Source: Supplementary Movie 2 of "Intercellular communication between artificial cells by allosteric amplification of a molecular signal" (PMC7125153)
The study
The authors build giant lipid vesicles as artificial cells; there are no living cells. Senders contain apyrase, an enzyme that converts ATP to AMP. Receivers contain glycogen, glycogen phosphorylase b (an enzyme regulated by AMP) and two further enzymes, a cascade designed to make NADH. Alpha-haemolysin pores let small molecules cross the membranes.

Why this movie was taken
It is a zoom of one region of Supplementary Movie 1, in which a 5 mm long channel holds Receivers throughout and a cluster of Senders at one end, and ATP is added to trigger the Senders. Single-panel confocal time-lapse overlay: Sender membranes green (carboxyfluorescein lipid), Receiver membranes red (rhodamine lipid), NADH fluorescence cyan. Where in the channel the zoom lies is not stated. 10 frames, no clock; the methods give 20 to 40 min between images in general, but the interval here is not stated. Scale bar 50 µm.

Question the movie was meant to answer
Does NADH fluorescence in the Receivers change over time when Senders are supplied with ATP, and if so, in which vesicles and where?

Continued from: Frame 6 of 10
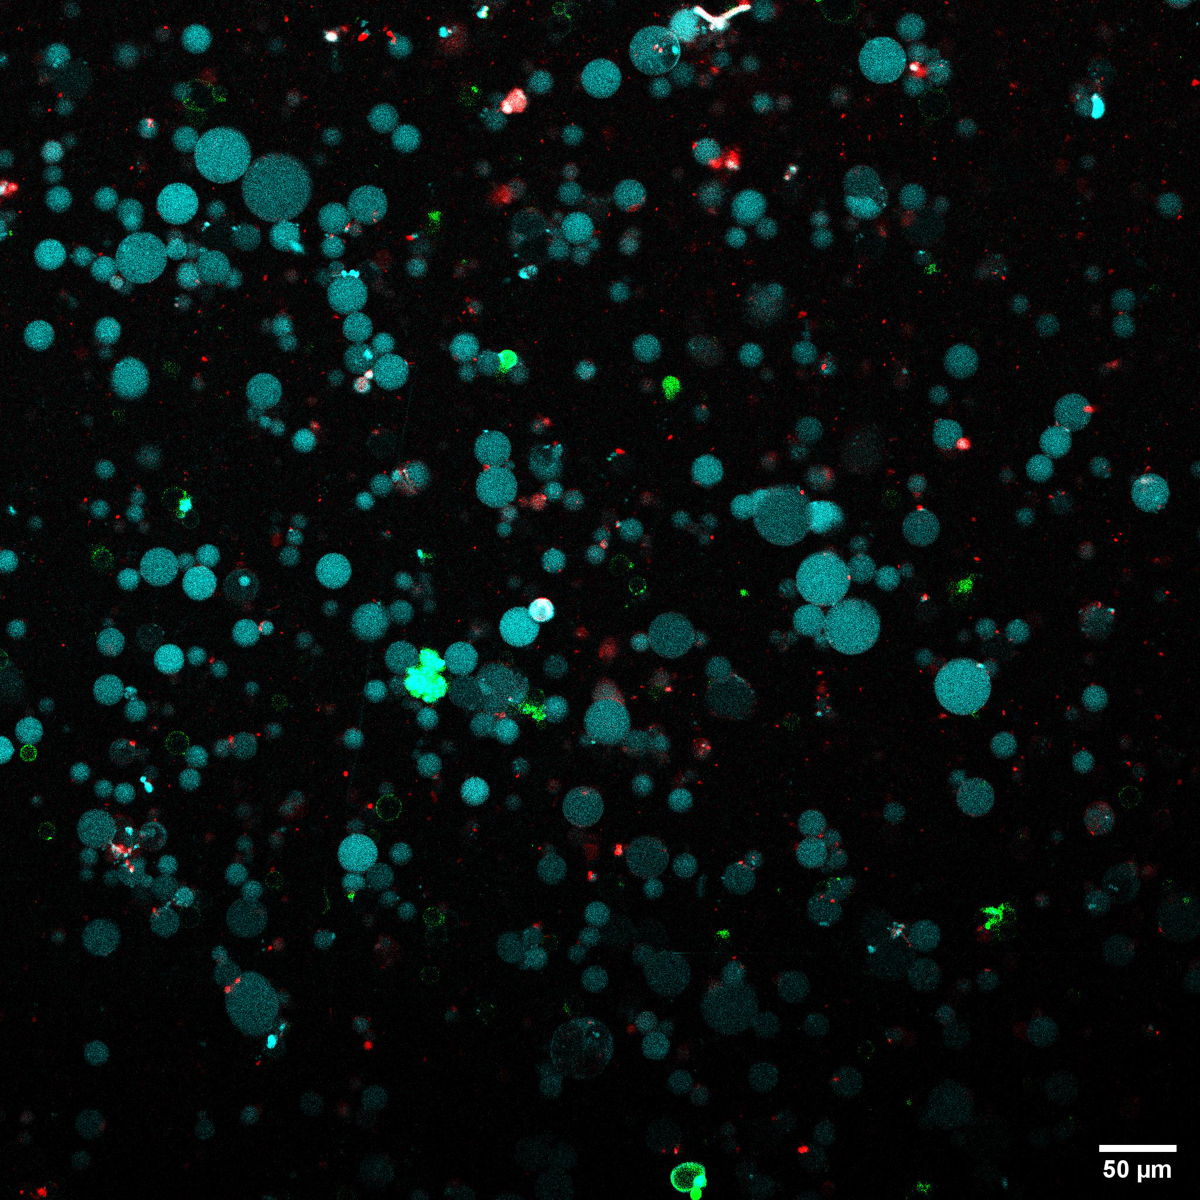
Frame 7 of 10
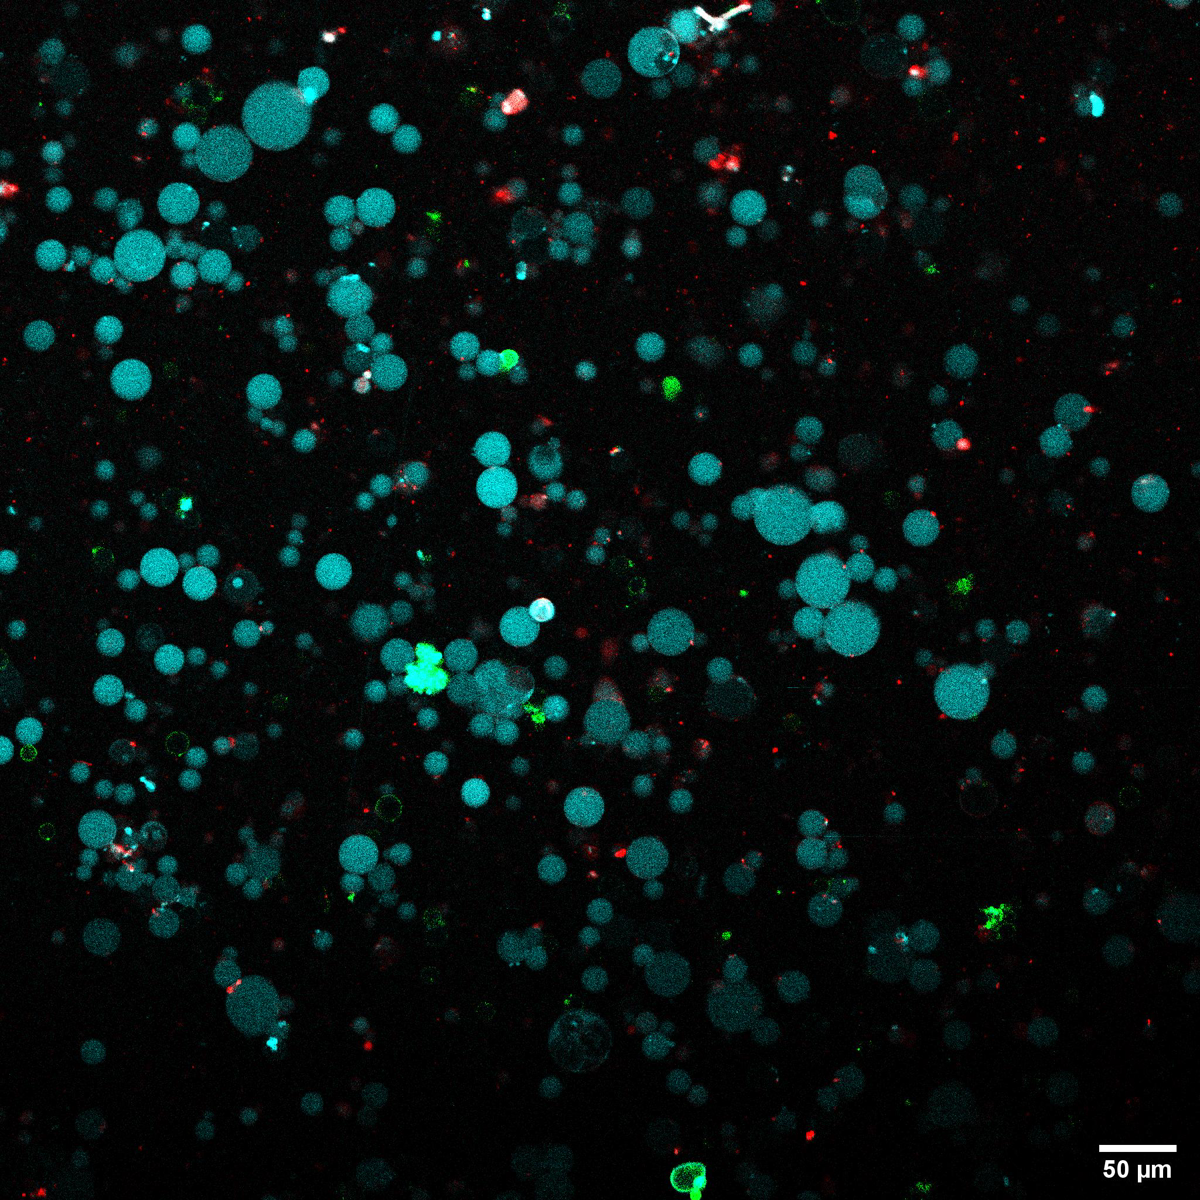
The slower Receivers are still making NADH, and some now match or pass their early-responding neighbours, as expected if AMP-activated phosphorylase is still drawing on glycogen. Signal rises by more than half in the stacked pair above the Sender clump and in the large Receiver right of centre. The slow member of the largest pair probably rolled about 45 µm around its partner, carrying a small attached vesicle, and is now brighter than that former leader, which keeps losing signal. The crossover thus reflects gain in one and gradual loss in the other.

A second kind of loss appears, as individual Receivers empty within one interval. A large bright Receiver near the far edge from the Senders falls by more than four fifths, leaving a faint outline of the same size in the same place. Another, in the half nearer the Sender end, goes from filled to a dark outline in the same way. Drift out of the plane would not keep the outline, so their contents probably escaped through a membrane that survived, by new pores or a brief opening. Several other Receivers near that far edge dim partway. No front spreads from the Sender clump.

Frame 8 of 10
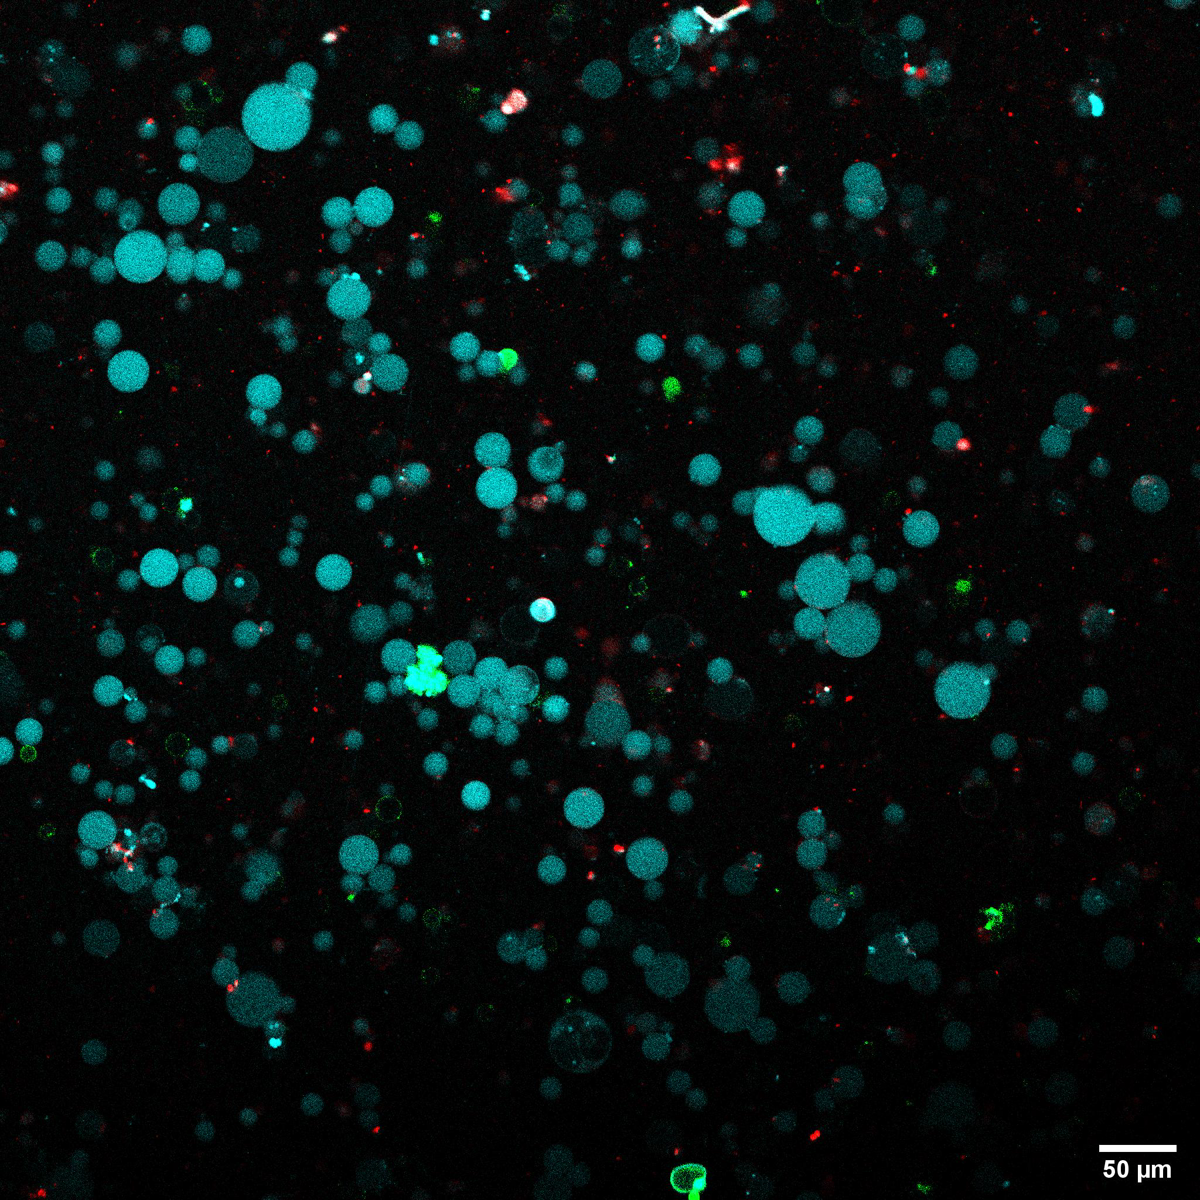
More Receivers empty abruptly while a shrinking group still makes NADH, and gains no longer outweigh losses: only about a tenth of lumens rise clearly, and a fifth fall. Two vesicles right of the Sender clump, one touching the very bright small vesicle and one farther right, lose about nine tenths of their signal and become faint outlines of about the same size. The bright small vesicle stays put, so drift is unlikely. A Receiver near the left edge and one at the top edge dim strongly, and the former leader of the largest pair, already fading, drops by more than a third.

Newly inserted α-haemolysin pores could do this: in the authors' calcein movie, vesicles given the toxin empty one by one at very different times and keep their outlines. A brief opening and resealing of the membrane, which could also spill enzymes, is the other likely cause; the movie does not separate them.

The leader's partner brightens, as do the large Receiver right of centre and several beside the Sender clump, consistent with continuing AMP-activated glycogen breakdown. Some dark Receivers may therefore have emptied rather than lacked enzymes.

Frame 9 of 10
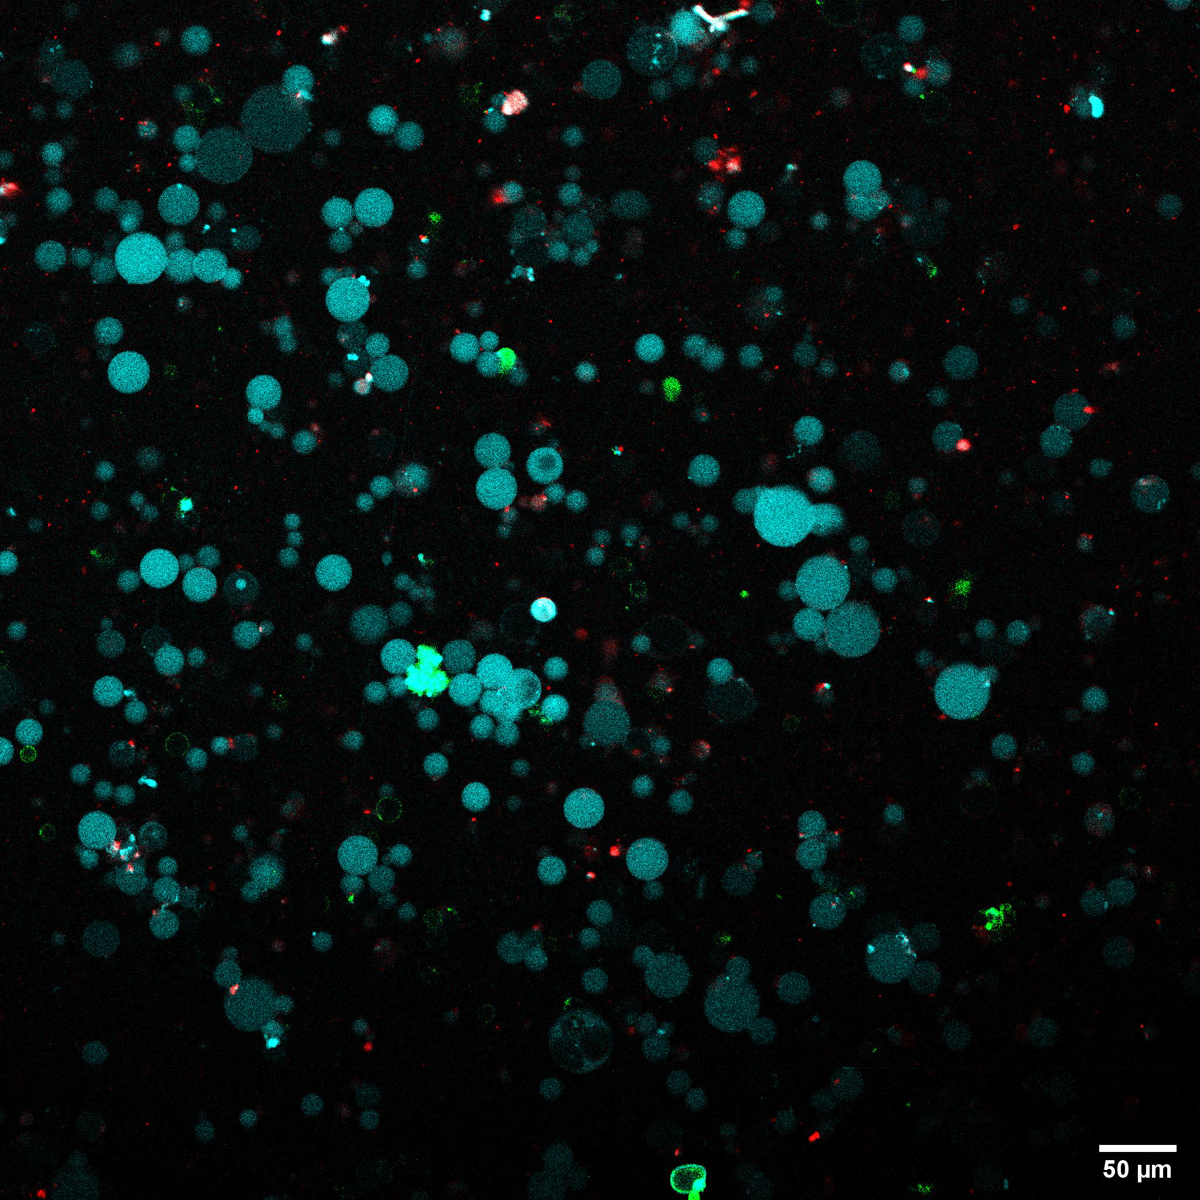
NADH loss now outweighs synthesis: abrupt emptying of individual Receivers gives the clearest changes, and the typical lumen also fades by about 8 percent. The large late responder of the largest pair, among the brightest vesicles one frame ago, loses about three quarters of its signal and falls to about the same haze as its partner, yet keeps its size and outline. The small vesicle attached to it stays bright, so bleaching, refocusing or falling AMP would not explain the loss. An opening that resealed before all the NADH escaped, or leakage still under way through pores, could. A bright Receiver on the right side, a smaller one below the large bright vesicle right of centre, and another just right of the cone-shaped group also fade to faint outlines.

Well-filled Receivers are thus slowly draining rather than resting at a plateau, although the large one right of centre nearly holds. Large lumens in the half nearer the Sender end brighten, perhaps from continued synthesis, though focus may contribute. One Receiver beside the stacked pair shows its dark inner compartment more sharply, probably a nested vesicle that lacks the cascade. Retention, through pores or membrane survival, now determines what a Receiver holds as much as its loading does.

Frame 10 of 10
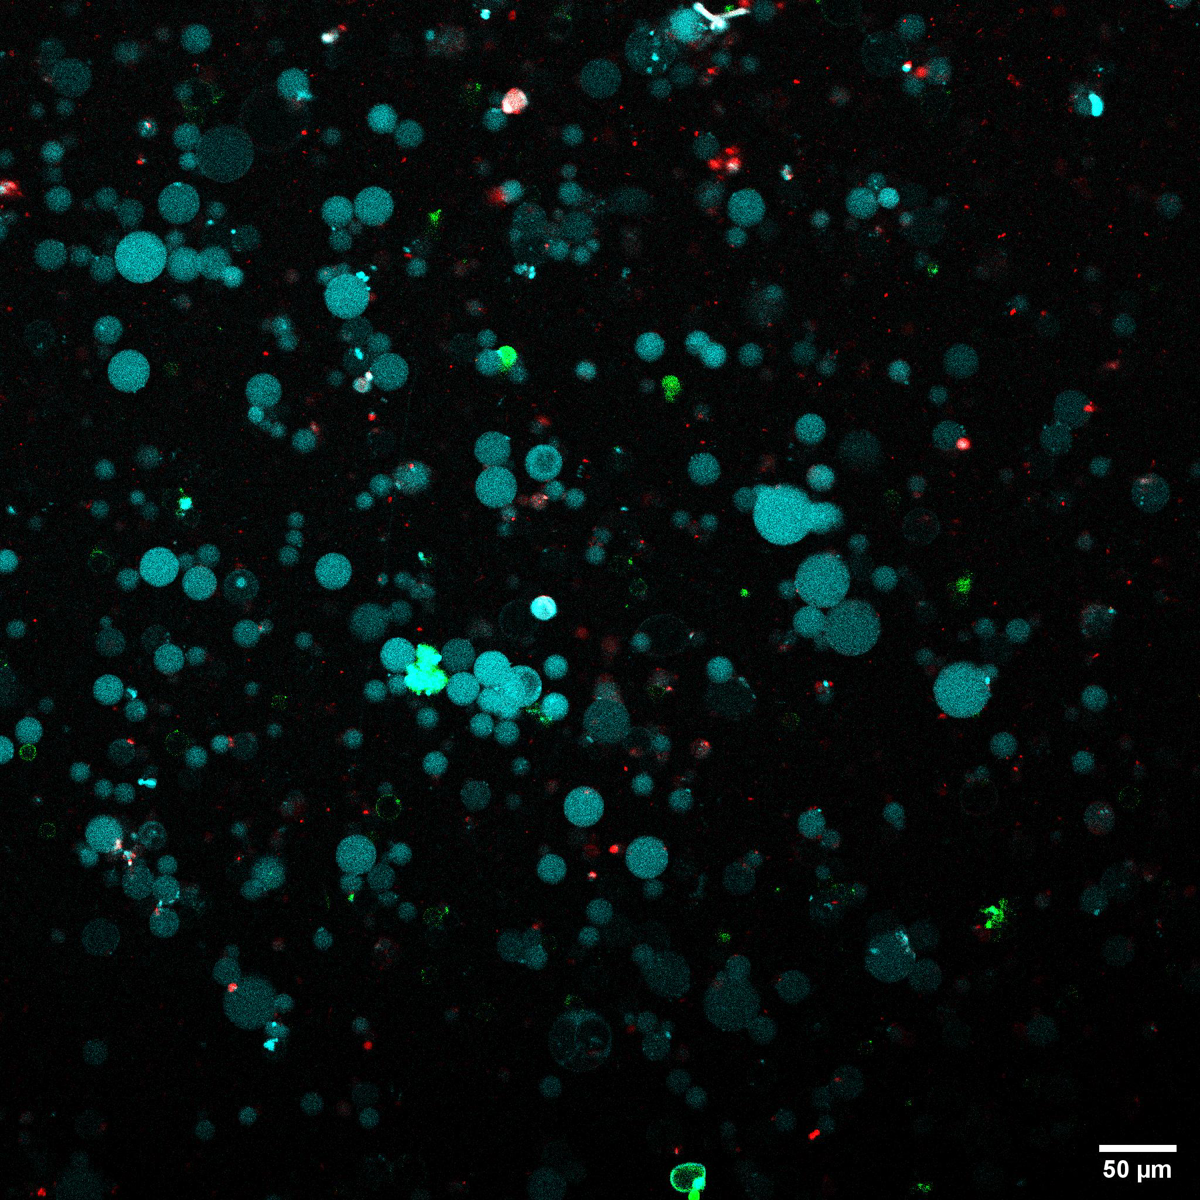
The Receivers as a population are losing NADH rather than holding a plateau: the typical lumen fades by about 9 percent, nearly a third fade by more than 15 percent, and only about one in twenty clearly gains. Individual vesicles also keep emptying. The late-filling large Receiver of the largest pair, reduced to haze last time, is now barely an outline, while the small attached vesicle keeps its signal and its partner fades by about a fifth. It has therefore kept leaking or opened again. The Receiver beside the small Sender above the stacked pair and another left of the two bright lower-middle vesicles also turn faint. In the close pair near the top right, the upper member disappears, through rupture or drift.

Net synthesis has probably fallen below leakage, through substrate depletion or loss of enzyme, though photobleaching or focus could add to the general fading. Receivers here filled at different rates with no visible front. The whole-channel movie does show a front moving away from the Senders, and this field lies near its origin. That fits AMP switching on phosphorylase, but without a no-ATP or no-Sender comparison, this movie alone cannot prove that AMP was the trigger.

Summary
Two vesicle populations form this signalling system. Apyrase in Senders should convert ATP to AMP, which crosses α-haemolysin pores and activates glycogen phosphorylase b in Receivers; glycogen breakdown then feeds NADH production. The movie shows only the NADH, not the AMP.

In frame 1, a minority of Receivers already hold NADH-channel signal and most are dim. Dim Receivers fill at different rates, mostly by frames 6 to 7. Early leaders behave differently: several fade smoothly from frames 1 to 5 onward, one right of the cone-shaped group falling to about a fifth by frame 6. From frame 7 individual Receivers also empty within one interval while keeping their outlines, and after that the typical lumen loses 6 to 9 percent per frame. Final NADH therefore probably reflects synthesis, leakage and membrane survival together.

The interval is not stated; if the general 20 to 40 min applies, ten frames span about 3 to 6 h.

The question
Yes, NADH fluorescence changes: it rises in many Receiver lumens, most clearly between frames 1 and 6, with gains in some to frame 8, then declines overall, while the spaces between vesicles stay dark.

As for where, the field matches the stretch about 1.0 to 1.8 mm from the Sender end of the whole-channel movie, just beyond the dense Senders. Within it no front is visible, and the time to fill shows no relation to the nearest Sender. The whole-channel movie supplies the distance dependence: Receivers at 1 to 2 mm hold signal in its first image, those at 2.5 to 3.3 mm rise by its second, and those beyond 4 mm only by its third to fourth. The zoom thus lies near the front's origin. Its dim lower edge is the side nearest the Senders and is probably optical, since those Receivers rise in the same proportion.

It cannot alone show that Sender AMP caused the rise. The paper's other movies support this: Receivers given AMP directly, without Senders, start dark and fill, and Unsusceptible Receivers near Senders stay largely dark. No-ATP and no-apyrase controls are still missing from the movies.

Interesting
1. Touching Receivers fill at very different rates: the slow member of the largest pair is dark in frame 3 and filled in frame 6. Receivers given AMP directly also fill unevenly, reaching half their final signal anywhere from frame 7 to 27 of 27, so much of the spread is intrinsic (fairly confident). Protein loading in other giant vesicles varied from 2.4 to 41 percent (PMC10127275). Labelled phosphorylase and pore titration would separate enzyme from pore loading.

2. Early leaders fade smoothly while late fillers brighten. More pores could speed both AMP entry and NADH loss (moderate confidence), though initial background or focus could contribute. Single-vesicle traces, z-stacks and a co-encapsulated dye small enough to pass the pores would help.

3. Receivers lose signal abruptly yet keep their outlines: the late-filling member of the largest pair falls by three quarters between frames 8 and 9 and is nearly empty in frame 10, while its attached vesicle stays bright. Late pore insertion is possible, since α-haemolysin empties calcein-filled vesicles one by one at different times with outlines kept. Osmotic opening and resealing is the alternative, perhaps as glycogen becomes small sugars; in other giant vesicles each burst releases only part of the contents (PMC4197780). The loss is fairly sure, the cause open. A large co-encapsulated dextran, faster imaging and varied bath osmolarity would distinguish them.

